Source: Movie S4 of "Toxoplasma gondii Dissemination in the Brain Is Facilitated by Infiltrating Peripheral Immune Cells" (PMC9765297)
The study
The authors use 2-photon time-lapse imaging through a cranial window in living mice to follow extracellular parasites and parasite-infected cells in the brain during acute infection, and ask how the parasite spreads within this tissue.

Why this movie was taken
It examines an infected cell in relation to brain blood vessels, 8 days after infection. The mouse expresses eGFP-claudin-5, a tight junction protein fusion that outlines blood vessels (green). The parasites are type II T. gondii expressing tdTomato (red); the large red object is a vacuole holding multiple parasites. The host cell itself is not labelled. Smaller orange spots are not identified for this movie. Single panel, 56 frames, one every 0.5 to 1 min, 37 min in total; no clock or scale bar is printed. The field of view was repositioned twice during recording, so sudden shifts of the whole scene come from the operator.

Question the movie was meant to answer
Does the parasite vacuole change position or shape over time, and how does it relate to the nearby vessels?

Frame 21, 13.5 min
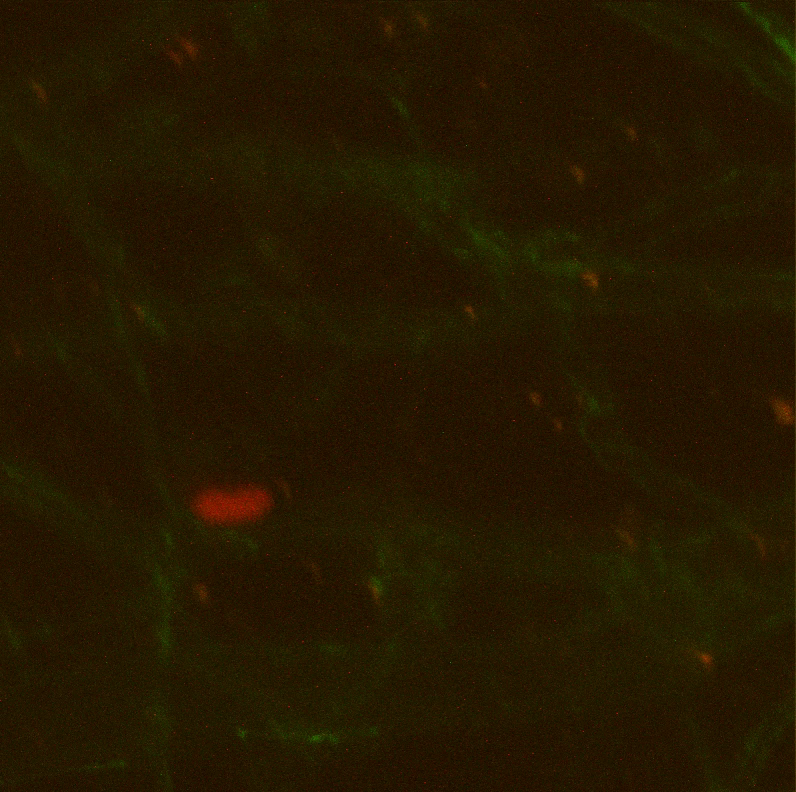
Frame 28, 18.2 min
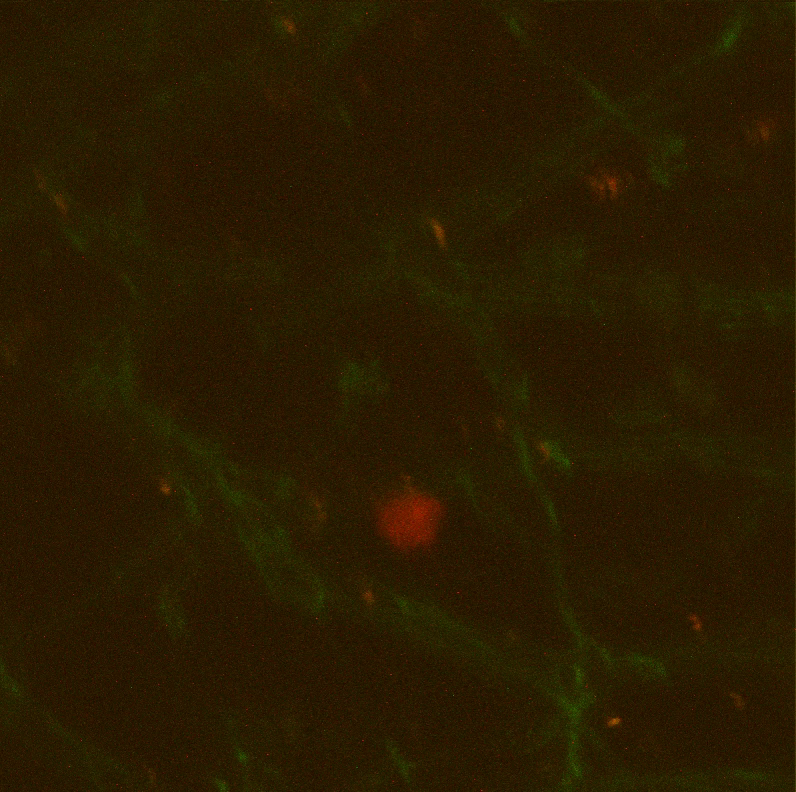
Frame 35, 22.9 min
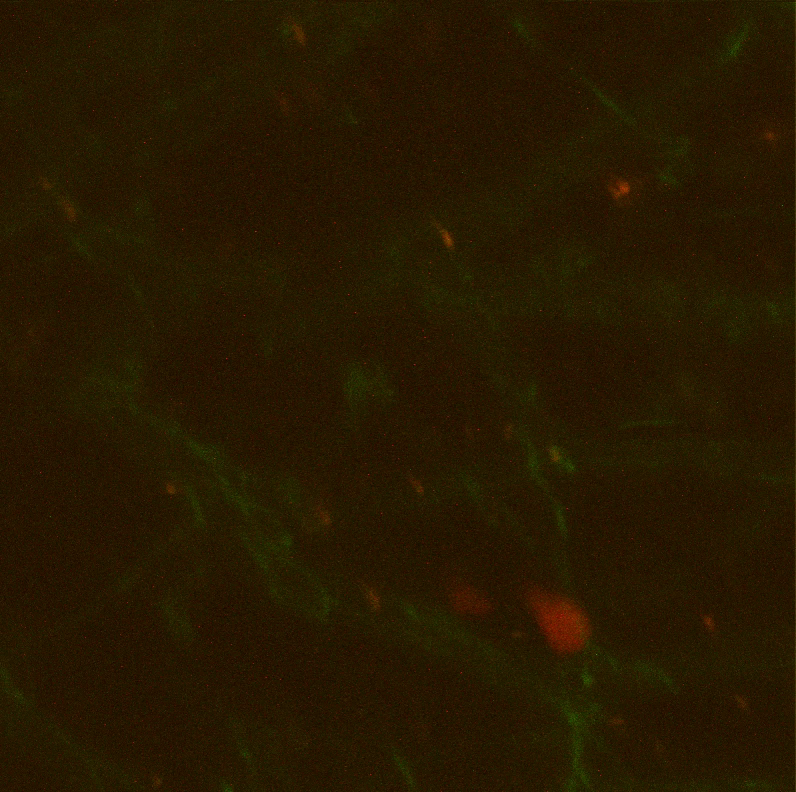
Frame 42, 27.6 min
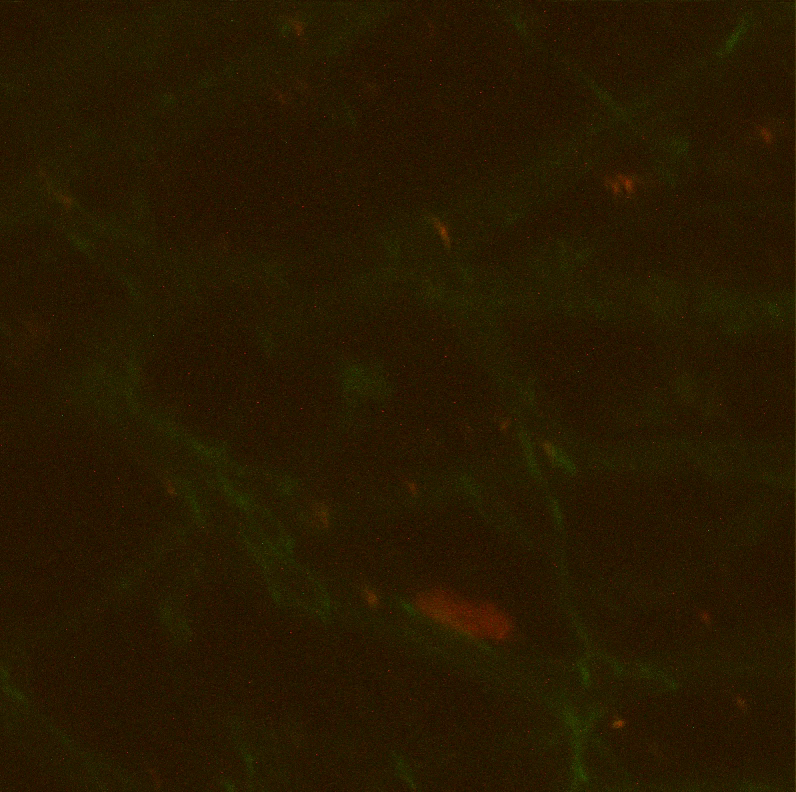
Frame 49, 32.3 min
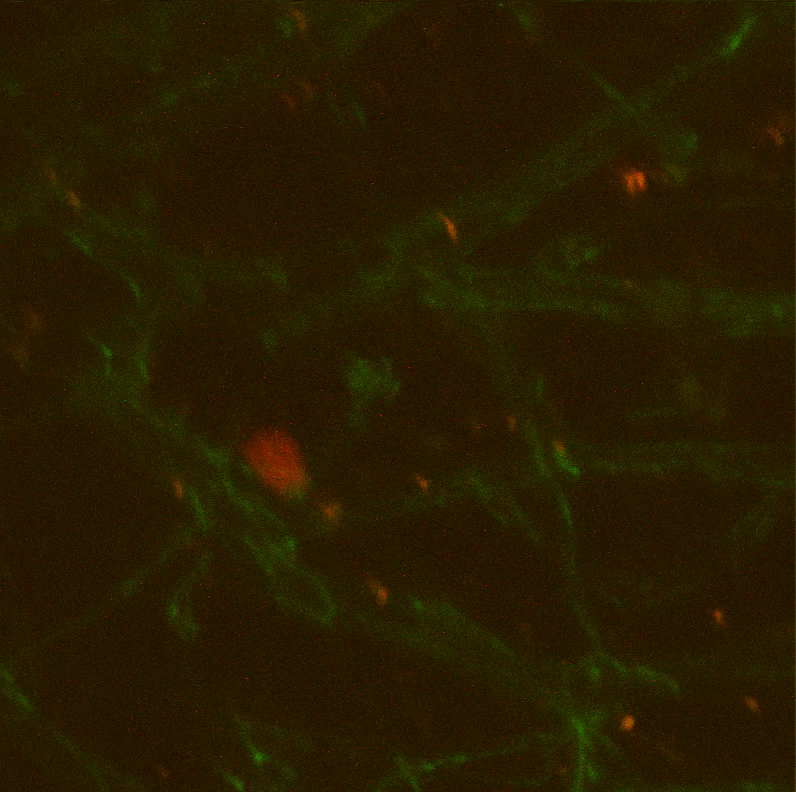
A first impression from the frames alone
The parasite cargo moves by draining through a narrow band and regathering at the far end. Seen: from a rounded mass the tdTomato cargo sends out a dim narrow extension (19.5 min), becomes a band nearly three rounded widths long with its wider end still at the old site (20.9 min), and is then mostly gathered at the far end with a dim tail (22.2 min). The bulk therefore changes ends rather than sliding as a fixed body. A similar transfer appears at the start: round mass with a dim extension at 0 min, two near-equal lobes at 0.7 min, one elongated body at 2.0 min. Known: parasites are fairly stiff cells, while a vacuole membrane and its host can deform. Inference: parasites are probably rearranged in near single file through a constricted part of a crawling host. This would be an unusually fluid behaviour for a multi-parasite vacuole and would let a large load pass through tight tissue.

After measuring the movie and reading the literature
Parasite load stretches, shifts forward, and regathers
In one infected cell moving through a living mouse brain, the parasite load stretched once from a ball into a long thin band, shifted most of its mass to the far end within about two minutes, left a small piece behind, and then took it back.

What could not be tested comes first. The host, vacuole membrane and individual parasites are unlabelled and only a flattened movie is available, so the cause of the shape change, the number of vacuoles and any single-file passage remain inference. The evidence is one full event in one cell; 0 of 4 other movies opened repeat it.

The event is real. After registration to the vessels, the share of parasite signal in the front half goes from 0 (frames 28-30) to 5%, 34%, 94% and 99%, almost unchanged at three thresholds. Length doubles, from 85 to 163 px, and returns to 89. The reader missed the sequel: 13-15% of the signal sits apart in frames 35-37, separated by background-level signal in the first two, and merges by frame 38.

Slow imaging is the main artefact risk, because planes are taken in sequence. A forward-moving rigid ball cannot leave the overlaps seen from frame 33 to 35, but the test is weak for frames 31-33, so smear may supply part of the band. A tilting rod fails on width and on splitting.

Several measurements go against the reading. Summed signal drops about 24% in the band phase. The elongation is about 1.9-2.3 rounded lengths, not nearly three. No frame shows clearly wide mass on both sides of a neck; the narrow stretch is the leading tip in frame 31 and the tail in frame 33. Passage through a fixed gap is therefore not shown, and the host's own thin processes would explain it as well. The band is about 5 um wide on an estimated scale, wider than one tachyzoite, so single file is not supported. Several vacuoles in one host remain quite possible.

The source paper already says vacuoles often became highly distorted, with changing parasite configuration, and suggests dense tissue as the reason, citing another movie. Fig. 3G, from this movie, prints both band and separated lobe without comment. Figs 1, 2, 4 and 5 add no shape measurement. The Discussion suggests rigid parasites may hinder their host; this cell shows a load that still deformed, without refuting that. The nearest other papers opened concern amoeboid infected dendritic cells and nuclear squeezing.

The core finding is ordinary for this paper. What remains is a measured mass shift and a recovered lobe, in one cell.

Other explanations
1. Motion smear from planes taken one after another (10-20 frames each, volume every 30-60 s). Test: for a rigid ball that only moves forward, one frame's front cannot exceed the next frame's rear by more than the ball's length. Excess at thresholds 9/13/18: f31-32 27/26/5 px, f32-33 11/12/11, f33-34 42/44/22, f34-35 72/70/70. f33-35 are clear; f31-33 alone are weak, so smear may supply much of the band length in f32. The lowest threshold (7) merged neighbouring spots and is unusable. As sole cause about 10%.
2. Rigid rod tilting in depth: end-on it would be about 41 px across, not about 70, and it cannot split. About 2%.
3. Several vacuoles in one host separating and regrouping: the separated lobe and the two-lobed frames 2, 7, 14 fit; lobe shares vary (0.52/0.48 to 0.87/0.13), against one fixed split. About 45%, compatible with the best explanation.
4. Two infected hosts touching: the background-level gap fits; rejoining and moving on as one body speaks against. About 10%.
5. Drift or focus: vessels register well. Below 3%.

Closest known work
Nearest: PMC9765297 (source, opened): same movie, shape distortion stated, same general explanation. Left as new: the measured shift of mass and the separation and recovery of a lobe in one event.
PMC4583262 (opened in part): infected dendritic cells migrate amoeboid-like in collagen; host shape scored, passages read do not cover vacuole deformation.
PMC4796365 (opened in part): uninfected dendritic cells deform the nucleus to pass constrictions; related mechanics, different cargo.
PMC4446200, PMC8254729, PMC6436526 (opened by keyword): migration of infected NK cells, dendritic cells, microglia; no vacuole deformation passage found.

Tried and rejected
Rigid tilting rod, drift, and repeated frames in the window. Motion smear as sole cause (weak for f31-33 taken alone). Fixed neck: looked for a dumbbell profile, none clear in f29-35. Lobe of constant size through the movie: not supported. Axisymmetric volume estimate fell from 214k to 153k px3 (f28 to f32), against strict conservation, but it depends on threshold and an unstated projection. Single file: not testable here.

